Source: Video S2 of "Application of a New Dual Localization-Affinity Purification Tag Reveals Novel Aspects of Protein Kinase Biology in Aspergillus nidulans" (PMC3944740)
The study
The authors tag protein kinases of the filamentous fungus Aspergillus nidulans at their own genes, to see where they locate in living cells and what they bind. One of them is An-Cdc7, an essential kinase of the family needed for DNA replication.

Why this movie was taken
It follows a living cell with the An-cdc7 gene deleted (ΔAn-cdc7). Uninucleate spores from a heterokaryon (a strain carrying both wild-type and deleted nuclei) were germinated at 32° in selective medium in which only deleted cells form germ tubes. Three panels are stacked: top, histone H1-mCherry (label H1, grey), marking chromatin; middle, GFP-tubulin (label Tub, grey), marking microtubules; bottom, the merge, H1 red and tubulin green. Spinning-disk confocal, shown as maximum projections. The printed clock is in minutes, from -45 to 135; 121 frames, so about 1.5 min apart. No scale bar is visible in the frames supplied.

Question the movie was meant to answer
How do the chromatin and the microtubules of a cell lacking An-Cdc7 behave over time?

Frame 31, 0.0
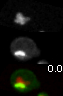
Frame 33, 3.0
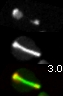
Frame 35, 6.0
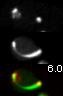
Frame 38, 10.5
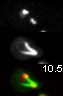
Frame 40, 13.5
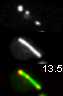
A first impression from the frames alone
The first spindle elongates at once, but both second-round spindles stay short, even the one with little chromatin. Seen: the first spindle roughly doubles its length within 1.5 min. At 108.0-112.5 the H1-poor spindle barely lengthens and its H1-rich neighbour lengthens modestly. Partial or late replication with cohesion could restrain the richer spindle. The poorer one carries only a few faint H1 spots, so an outward-force balance set by tethered sisters is a less obvious explanation. Inference: spindle length control may differ between rounds, for example through motor or midzone regulator activity, limited tubulin shared by two spindles, or loss of inherited An-Cdc7, which Video S1 places on spindle pole bodies.

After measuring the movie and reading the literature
Second-round spindles start shorter; cause unknown
In the one filmed fungal cell lacking a DNA-replication kinase, the first division spindle stretched across the cell within minutes, whereas both spindles of its second attempt looked shorter for about six minutes, before the one with little visible chromatin stretched late; flat images of one cell cannot say why.

The test that matters most cannot be run: true pole-to-pole length. The movie is a maximum projection without a pole marker, and it is the only one of the four supplied that shows this mutant. Everything below is one cell, with one first-round and two second-round spindles.

The contrast is visible. The first spindle goes from 11.1 to 24.0 px in 1.5 min and 29.8 px at 3 min, spanning the cell. In the second round the H1-poor spindle is 14.0 and 13.1 px at 108.0-109.5, and does not grow up to 111.0 where it can still be separated (threshold 160). The H1-rich one goes from 6.8 to 8.7 px at 108.0-112.5. The reader's wording for those frames stands; my first version wrongly said the two were swapped. The lead leaves out three things: the H1-poor spindle is about twice as long as its neighbour, it had stepped from 7.7 to 14.0 px just before, and at 114.0 it is 20.5 px (12.6 at the strictest threshold, since it has dimmed). 'Stays short' is therefore a pause, not an end state, for that spindle.

Why is untested. Within the second round, more H1 goes with a shorter spindle, as restraint by chromatin would give. Across rounds it fails: the first spindle held all the H1 and was the longest. Nor is H1 a DNA count here. The small-to-large ratio runs 0.76, 0.55, 0.23, then 0.49-0.66 across the two mitoses, and H1 is known to move between A. nidulans nuclei.

Tilt in depth is open, since the rich spindle looks round. Shared tubulin is open too: each second-round spindle carries less signal than the first, although the free level in the cytoplasm is higher. Crowding and faulty poles are untested. Partial replication would fit the short rich spindle and short mitosis, but total H1 does not rise (Fig 8E). A change in motors or loss of inherited An-Cdc7 was not measured, and two spindles that differ in one cytoplasm weigh against a simple cell-wide switch.

The paper pictures the short second-round spindles in Fig 8D, without 114.0, and gives every first-round frame in Fig S3E, but does not compare lengths. Restraint of spindle length by cohesion and two-sided attachment is known in yeast. What is new is a measurement in one cell. The observation is partly confirmed; whether length control differs between rounds cannot be told from this film.

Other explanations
1. Depth tilt, about 0.2. For: maximum projections; the rich spindle looks round (7.7 x 6.0 px at 108.0); cell body about 23 px wide. Against: the poor spindle holds a steady rod shape at 108.0-109.5. Not testable here.
2. Tubulin or assembly factors shared by two spindles, about 0.15. For: signal per spindle is lower in the second round (about 5,600-6,300 and 10,700-12,500, a check, raw) than in the first (about 14,400-22,100, net; not the same background treatment). Against: the two together reach 15,100-16,100 net and the cytoplasmic level is higher (about 41 against 28-31) in a larger cell (about 930 against 500 px).
3. Crowding, cell geometry or faulty poles, about 0.15. For: spindles touch at 111.0-112.5, a side prong is visible on the lower one, the cell has a neck. Not tested.
4. Partial or late replication with cohesion in the rich nucleus, about 0.12. For: short spindle, short mitosis (about 9-10 min against about 30). Against: total H1 is flat in Fig 8E and falls slightly in my sums (about 12,800 at 0 to 10,400 near 100 min); does not explain the poor spindle's pause.
5. Round-specific change in motors, midzone or inherited An-Cdc7 (the reader's idea), about 0.08. For: An-Cdc7 is on wild-type mitotic poles; both second spindles are shorter than the first. Against: the two second spindles differ in one cytoplasm. No such protein was imaged in the mutant.

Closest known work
Nearest: PMC3944740 (source, opened): same cell, both rounds and both short spindles pictured; left as new is only the length measurement in 1 cell, including elongation at 114.0.
PMC3190345 (opened, passages): budding yeast with weak cohesion lengthen spindles in replication arrest (1.13 to 2.05 µm); same force-balance idea, other organism, replication begun.
PMC2577889 (opened, passages): in hydroxyurea, fewer bipolar attachments reduce inward force; same idea, no second round.
PMC8699587 (opened, passages): review; yeast lacking Cdc6 or Dbf4 enter mitosis unreplicated; no second round in passages read.
PMC6095493 (opened): H1 moves between nuclei of one A. nidulans compartment; supports caution about H1, no spindle data.
PMC4492595, PMC4086812 (opened, passages): A. nidulans Src1 and augmin; no comparison of rounds in passages read.

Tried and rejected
Rejected my own first claim that the reader mispaired spindles and nuclei: rechecking the 108.0-112.5 lengths shows the wording holds. Repeated frames, saturation and threshold do not explain the first-round doubling. Shared tubulin was too firmly dismissed in my first version; signal per spindle is lower. Wild-type pole separation from Video S1, 5.4 to 11.7 px over 3 min, is only qualitative: other marker, scale not checked. S4 pole detection was too noisy; viewed by eye only. Searches found no direct match for unequal spindles in one replication-blocked cell. Missing and not possible here: 3D pole tracking, DNA measurement per nucleus, more cells.

